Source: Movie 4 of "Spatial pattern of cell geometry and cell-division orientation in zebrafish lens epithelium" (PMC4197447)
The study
The authors image the lens epithelium, the single cell layer covering the lens, in living zebrafish embryos, to study where and when its cells proliferate and how their divisions are oriented.

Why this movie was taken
It is part of the basic description of a new double transgenic line, Tg(h2afv:GFP; EF1α:mCherry-zGem), in otherwise wild-type embryos. Green is GFP fused to a histone 2A variant, marking chromatin in every nucleus. Red is mCherry fused to a fragment of zebrafish Geminin, a cell-cycle reporter designed to be present in S, G2 and M phases and absent in G1; overlap looks yellow. Single panel, confocal time-lapse; a white arrow marks one cell. The paper's time-lapse scans were taken every 15 min at 24°C, but the interval, embryo age and scale are not given for this movie.

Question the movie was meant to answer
How do the red and green signals of an individual lens epithelial cell behave over time, and can they be used to tell its cell-cycle phase?

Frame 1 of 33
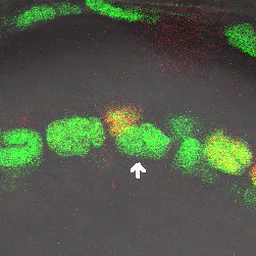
The lens epithelium is a single sheet of cells over the front of the lens. It supplies new cells, which in vertebrate lenses eventually move to the margin, leave the cell cycle and elongate into fibres. Here the sheet is seen edge-on as a row of nuclei, with the largely nucleus-free region beneath probably the fibre mass and the flattened nuclei across the gap probably the overlying cornea or skin.

H2A-GFP binds chromatin, so it shows every nucleus and should reveal chromosome condensation and separation. The mCherry-Geminin fragment reports ubiquitin ligase activity: APC/C with Cdh1 destroys it in G1, it accumulates once that ligase is switched off around S-phase entry, and it is destroyed again in mitosis. The test is whether one cell's reporter follows this cycle.

The epithelium is now unsynchronised and in interphase. Its H2A-GFP fills rounded, sometimes notched nuclei, with no condensed chromosomes. The arrowed nucleus has only a trace of Geminin, slightly above that of the H2A-only nuclei, so it is probably near the G1-S boundary. The neighbour on the side where the row continues without Geminin-rich nuclei has a clearer trace. The Geminin-positive patch at the arrowed nucleus's upper edge seems to be a separate, partly overlapping nucleus. On its other side, the next nucleus along the row has no reporter, which fits G1 or quiescence, and the one beyond it carries both markers and is probably in S or G2.

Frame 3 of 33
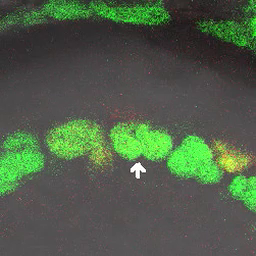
The arrowed cell and its neighbour away from the double-positive nucleus are both beginning to accumulate Geminin, as expected when APC/C-Cdh1 is switched off around S-phase entry. The arrowed nucleus's trace roughly doubles over these frames and its neighbour's nearly does, while their H2A-GFP does not rise in parallel and H2A-only nuclei at the end of the row stay at background. A shift of the optical section therefore does not explain the gain. The signals are still faint, so early S phase fits both.

The changes in shape are largely sectional: nuclei along the whole row and in the overlying layer change outline together. The Geminin-positive patch above the arrowed nucleus fades as that nucleus stays put, which supports its being a separate cell leaving the plane and not one degrading its reporter. Likewise, the double-positive nucleus farther along shows a smaller profile but keeps its Geminin.

The arrowed nucleus now has a deep cleft between two lobes. This is probably not division: H2A-GFP shows no condensed chromosomes or separating plates, and the nucleus lacked the strong Geminin expected before mitosis. A folded interphase nucleus, already faintly notched at the start, fits better, though two overlapping nuclei remain possible.

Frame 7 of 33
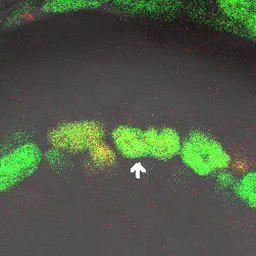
The arrowed cell is now clearly accumulating the Geminin reporter, as expected for a cell in early S phase. Its nucleus goes from a trace of mCherry to a speckled signal throughout, roughly doubling in steady steps over these frames. APC/C-Cdh1 has probably been switched off, so newly made reporter survives; because mCherry needs time to mature, the switch itself may have come earlier. A change of focal plane explains this poorly, since the arrowed nucleus keeps nearly the same H2A-GFP and the H2A-only nuclei at the end of the row stay at background.

Both lobes of the arrowed nucleus gain Geminin together and keep uncondensed chromatin, which favours one folded interphase nucleus, though two neighbours in step are not excluded. The cell on its other side also gains Geminin, strengthening the earlier hint that it too is in S phase. The nucleus toward the double-positive cell, still almost reporter-free when the interval began, now shows a faint signal throughout, including the side facing the arrowed cell. It reaches about the level the arrowed nucleus had at the start of the interval, so this cell is probably entering S phase a few frames behind.

The double-positive nucleus loses most of its H2A-GFP as well as Geminin, so it is probably leaving the plane and not degrading its reporter. The small double-positive profile beside the arrowed cell dims and returns, also probably a focal effect.

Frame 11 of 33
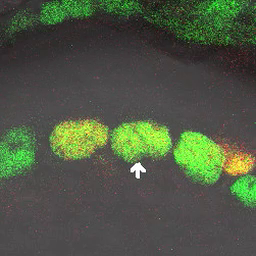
The arrowed cell stays in a Geminin-positive interphase, most likely S phase, with APC/C-Cdh1 still off so that the reporter persists. Its nucleus keeps mCherry speckles throughout while H2A-GFP looks slightly dimmer, so the Geminin signal rises a little and then levels. The chromatin is still uncondensed. The two lobes draw into one rounder profile with only a shallow groove, which strengthens the case for one folded nucleus, although a crease persists and overlapping nuclei are not fully excluded.

The neighbour away from the double-positive cell has a stronger Geminin signal than the arrowed cell, so it is probably further into S phase, or in G2. The nucleus between the arrowed and double-positive cells nearly doubles its Geminin while its H2A-GFP stays bright. The signal is strongest beside the bright neighbour, where overlap adds to it, but it also rises on the side facing the arrowed cell and nears the arrowed cell's level. This cell has therefore probably entered S phase too; the H2A-only nuclei at the ends of the row stay at background. The double-positive nucleus regains both markers together, confirming that its earlier loss was a focal effect and not degradation.

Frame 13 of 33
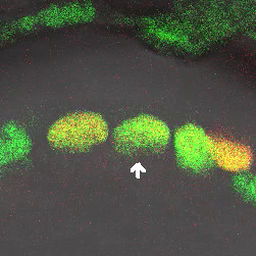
The arrowed cell stays in Geminin-positive interphase, most likely S phase. Its nucleus keeps mCherry speckles and diffuse H2A-GFP, so APC/C-Cdh1 is probably still off and the chromosomes have not begun to condense. Its groove smooths away, leaving one dome that spans the width of both former lobes, which further favours a single folded nucleus. The shallower profile and faint lower fringe probably come from sectioning a sloping edge, because nuclei along the row and in the overlying layer shift and change outline together.

The neighbour away from the double-positive cell remains more Geminin-rich than the arrowed cell, consistent with a later point in S phase or G2. The double-positive nucleus shows a larger profile with both markers strong, so more of it is in the plane. The nucleus between it and the arrowed cell keeps gaining Geminin on the side away from their shared border, and that side now matches the arrowed nucleus. Overlap cannot account for this, so the cell is probably progressing through S phase only slightly behind the arrowed cell.

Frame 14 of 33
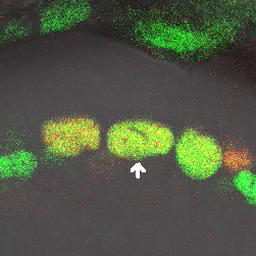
The three Geminin-positive neighbours keep accumulating or holding their reporter, as expected in S phase with APC/C-Cdh1 off. In the cell between the arrowed and double-positive cells, the slow rise continues: Geminin speckles are spread through its whole nucleus, and a gap now separates it from its bright neighbour, so none of this signal can be overlap. H2A-only nuclei at both ends of the row stay Geminin-negative, which argues against a general gain in mCherry detection.

The arrowed cell remains in S phase or G2, with uncondensed chromatin. Its Geminin strengthens abruptly as a fuller, brighter section of the nucleus comes into view, so part of this step is sectional. A short, dark oblique crease lies inside one continuous nuclear outline, as expected of an infolded envelope (a nucleolus could also exclude H2A-GFP), and the single-nucleus reading gains support.

The double-positive nucleus shrinks and loses more H2A-GFP than Geminin, so it is probably being grazed at its edge, with no sign of selective reporter degradation.

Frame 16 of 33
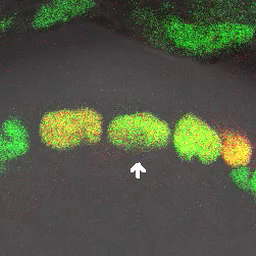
The middle cell keeps building up Geminin, so it is progressing through S phase with APC/C-Cdh1 probably still off. Its reporter rises by about a quarter over these frames while its H2A-GFP barely changes, and it now equals the arrowed cell's. The H2A-only nuclei at both ends of the row remain Geminin-negative.

The arrowed cell stays in S phase or G2. Its Geminin is no stronger and slightly patchier, its chromatin is uncondensed, and its crease disappears within one smooth outline. The middle nucleus meanwhile acquires a notch facing the fibres, the Geminin-rich nucleus on the arrowed cell's other side keeps one, and an H2A-only end nucleus shows a curved indentation. Such folds therefore occur with or without Geminin, so they are probably interphase nuclear shape revealed by the changing section, not a step toward division. The fibre-facing side is apical in zebrafish lens epithelium (PMC6215396), so a centrosome might sit in a notch, but nothing here labels it.

The double-positive nucleus regains H2A-GFP and Geminin together, again a focal effect.

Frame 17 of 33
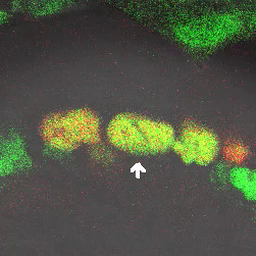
The middle cell holds its Geminin, consistent with continuing S phase and APC/C-Cdh1 still off. Its speckles look denser mainly because less H2A-GFP is in the section, and the reporter itself is unchanged, so no further accumulation can be claimed over this one step. Its signal is close to the arrowed cell's. The H2A-only nucleus at the end of the row beyond it brightens in H2A-GFP yet stays Geminin-negative. The middle nucleus also shows a narrow process reaching toward the arrowed cell. With uncondensed chromatin, it is probably a lobe or the edge of another nucleus brought into the plane, not a bridge between dividing cells.

The arrowed cell remains in S phase or G2, with somewhat stronger, more even Geminin and diffuse H2A-GFP. Its oblique crease returns within one outline, so the fold probably persisted while the section missed it.

The double-positive nucleus again shrinks and loses more H2A-GFP than Geminin, as in its earlier edge-grazing view. Faint nuclei also appear on the fibre side, supporting another shift in plane.

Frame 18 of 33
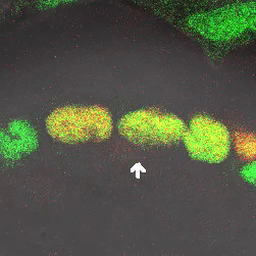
The lens epithelial cells hold their cell-cycle states over this interval, and most of the change comes from the whole row drifting and being sectioned at another level. The arrowed cell is still in S phase or G2: its nucleus keeps dense Geminin speckles and uncondensed H2A-GFP, so APC/C-Cdh1 is probably still off. Its flatter profile, missing crease and dim fibre-facing fringe fit another cut through a sloping edge.

The middle nucleus, now larger and rounder, loses its notch, and its narrow process shrinks to a small point touching the arrowed nucleus. This supports a lobe or edge passing through the plane. Rounding can precede mitosis, but its chromatin is still diffuse. Its Geminin persists without a clear further rise, consistent with continuing S phase.

The double-positive nucleus regains H2A-GFP alongside Geminin, confirming that it had been grazed at its edge. At the opposite end, a Geminin-negative nucleus shows a deep cleft, further evidence that infolding does not depend on S-phase entry.

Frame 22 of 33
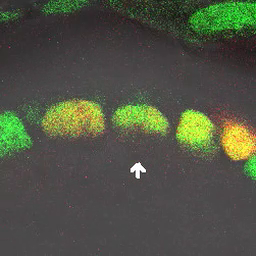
The lens epithelial cells mostly hold their cell-cycle states, and no cell enters mitosis. The arrowed cell remains in S phase or G2: its nucleus keeps Geminin speckles and diffuse H2A-GFP, so APC/C-Cdh1 is probably still off. Its nucleus becomes arched, then shows an abruptly smaller crescent with a dim fringe on the fibre-facing side. This is probably another cut through a curved or indented nucleus and not chromatin compaction, because H2A-GFP does not brighten or resolve into chromosomes and the middle nucleus shrinks at the same step.

The middle cell probably continues through S phase, with Geminin still mixed evenly through its brighter core; any further rise is hard to separate from the plane shift. A clear gap now separates it from the arrowed nucleus, strengthening the view that their contact was an overlapping edge and not a division bridge.

The double-positive nucleus comes more fully into the section with both markers strong. The Geminin-rich neighbour on the arrowed cell's other side keeps its reporter and uncondensed chromatin, so it is still before mitosis.

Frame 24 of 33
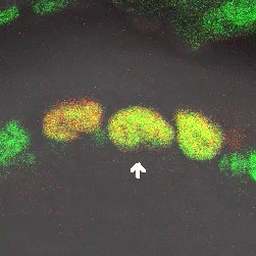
The arrowed cell remains in S phase or G2, and its crescent was indeed a partial cut. H2A-GFP first fills the dim fibre-facing fringe, then shows a large, notched nucleus with diffuse chromatin. The infolding seen earlier has therefore persisted, and nothing suggests condensation. Geminin is now dense and even across both lobes, so reporter has probably kept accumulating with APC/C-Cdh1 off, although a fuller section also strengthens the signal.

The middle cell likewise enlarges in section and keeps both markers strong. Its small dim central patch could be a nucleolus, which excludes chromatin. Its Geminin now looks similar to the arrowed cell's, consistent with both progressing through S phase or into G2.

The double-positive nucleus shrinks and almost vanishes, leaving a faint Geminin haze beside newly visible H2A-only nuclei. It is probably leaving the plane: mitotic degradation would remove Geminin while leaving H2A-GFP on the chromosomes. The Geminin-rich neighbour on the other side shows a deeper notch but still has uncondensed chromatin.

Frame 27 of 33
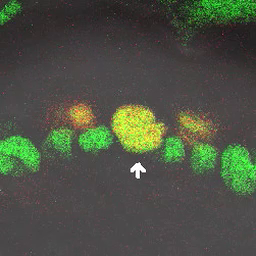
The arrowed cell remains in interphase, most likely late S phase or G2. Its nucleus keeps strong Geminin throughout, so APC/C-Cdh1 is probably still off. Its cleft first deepens until the two lobes look nearly separate, then the nucleus appears as one large, rounder body with a small side lobe. Diffuse H2A-GFP and Geminin in both lobes argue against division and favour a deeply folded nucleus cut at different levels. The rounding could be early preparation for mitosis, but it coincides with an abrupt change of plane and the chromosomes are not condensed.

The Geminin-positive neighbours on both sides shrink to dim profiles in that same step, losing H2A-GFP along with Geminin, so they are probably leaving the section. Small H2A-only nuclei come into view on their fibre-facing side. They are probably other G1 or quiescent cells brought into the plane, not new daughters: the Geminin-positive nuclei are still partly visible, and no mitotic figures preceded them.

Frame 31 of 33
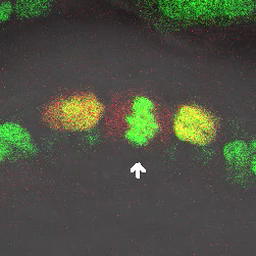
The arrowed cell enters mitosis. It first shows a cleft, Geminin-filled interphase nucleus; one frame later its H2A-GFP is bright, clumped and jagged, and Geminin has spread as a dim haze through the cytoplasm. The nuclear envelope has therefore broken down, releasing the reporter while chromosomes condense. The chromosomes then gather more gradually into a narrow, still ragged plate, as in late prometaphase or metaphase, presumably pulled into line by spindle microtubules.

The dim haze need not mean degradation, since dilution into the cytoplasm would also weaken it. Its persistence suggests that most reporter has yet to be destroyed. The plate stands across the epithelial sheet, so the unlabelled spindle probably lies within the sheet, which would keep both daughters in the layer.

All the chromatin joins one plate, strongly supporting a single folded nucleus. The cleft's return just before mitosis suggests the earlier rounding was sectional. Both Geminin-positive neighbours regain both markers, confirming they had left the plane, and remain in interphase.

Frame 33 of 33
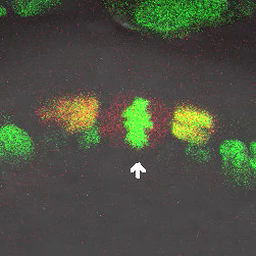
The arrowed cell remains in late prometaphase or metaphase, with no anaphase by the end of the movie. Its H2A-GFP stays in one compact, ragged plate across the sheet. The plate leans by roughly 20° in the middle of the interval and then stands nearly upright again. The spindle may be rocking before its axis is fixed, but the plane also shifts, so a different cut could produce the same lean.

Geminin haze persists on both sides of the plate without a clear decline, so most of the reporter has not been destroyed. In other cells the spindle checkpoint restrains APC/C-Cdc20 until all chromosomes attach, and that probably applies here. The haze alone does not prove it, because in other movies of this line some haze still lies between chromosome sets that have already separated. The neighbours change outline, one tapering and the other showing a cleft, but both keep Geminin with uncondensed chromatin, so they remain in interphase.

Together the markers separate this cell's nearly Geminin-free start, its S/G2 accumulation and its mitosis. Reporter loss and the daughters' return to G1 are not captured, so that part of the cycle is untested here.

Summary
The lens epithelium adds cells through unsynchronised divisions. APC/C-Cdh1 normally destroys the Geminin reporter in G1; once this ligase switches off near S-phase entry, reporter accumulates. H2A-GFP independently shows chromatin state.

The arrowed nucleus begins with only a trace of Geminin, just above H2A-only nuclei, probably at the G1-S boundary. Reporter doubles by frame 3, is clear throughout by frame 7 and dense by frames 17–24 while chromatin stays diffuse, indicating S phase or G2. Between frames 28 and 29 the nuclear envelope breaks down: Geminin spreads through the cytoplasm and chromosomes condense, then gather into a plate by frame 31. The cell is still in late prometaphase or metaphase at frame 33. One neighbour is already faintly positive at frame 1; the other starts at background, rises from about frames 3–4 and matches the arrowed cell by about frame 16. Both remain in interphase. Many apparent nuclear shape changes are sectional.

The interval is not given. If it was 15 min, as elsewhere in the paper, the trace of reporter at the start to envelope breakdown took about 7 h at 24°C, and the cell then spent at least an hour before anaphase. In Movie 6 (12 h in 50 frames, so about 15 min each), two epithelial cells already positive at frame 2 broke down their envelopes 16 and 27 frames later, and separated their chromosomes 2–3 frames after that.

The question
Partly. In one cell, H2A-GFP persists throughout while Geminin goes from a trace (frame 1) to clear (7, 11) and strong (17, 24), then disperses at envelope breakdown as H2A-GFP condenses (29, still so at 33). Together the markers distinguish a G1-like or just-entering state, S/G2 and mitosis. The neighbour that starts at the level of H2A-only nuclei gives the clearest negative-to-positive transition. Geminin alone would not identify mitosis: its haze is dim but present at metaphase, so chromatin shape is needed. The movie cannot separate S from G2, quiescence from G1, or very early S from G1, because no DNA-synthesis marker is present. Anaphase, reporter destruction and Geminin-negative daughters are not shown here; in Movies 5 and 6 some haze still lies between separated chromosomes, and the daughters fade over the next few frames. Bright mCherry nuclei also lie inside the lens beneath the epithelium in Movies 1 and 5, probably in fibre cells, so outside the epithelium a positive nucleus need not be a cycling one. Focal shifts also make absolute intensity unreliable.

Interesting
1. The arrowed cell divides before a neighbour that had more Geminin until about frame 23. Extending the early rises backward puts the neighbour's start only about two frames earlier, so a modest difference in S or G2 length could reverse the order, and a difference in reporter expression is also possible. In Movie 6 the more Geminin-rich of two adjacent cells divides first, so the reversal is not a rule. I am fairly confident of the order, but not of the cause. Volumetric tracking with a PCNA reporter would separate S from G2.

2. Three adjacent cells begin to gain Geminin within about five frames, by extending their early rises backward, while H2A-only nuclei farther along do not. Movie 6 also has two adjacent cells rising close together. They could be recent relatives or share a local growth signal, but chance is plausible with so few cells. Lineage tracing and spatial statistics on whole lenses would test this.

3. Deep clefts occur in nuclei with and without Geminin, and the arrowed cell's lobes resolve into one plate. A deeply clefted, Geminin-rich nucleus in Movie 6 likewise divides as a single nucleus. Folding is probably normal interphase shape, perhaps from crowding or cytoskeletal pressure. I am fairly confident of the folding, but the mechanism is a guess. Nuclear-envelope, actin and centrosome labels in three dimensions, plus acute cytoskeletal inhibition, would test it.

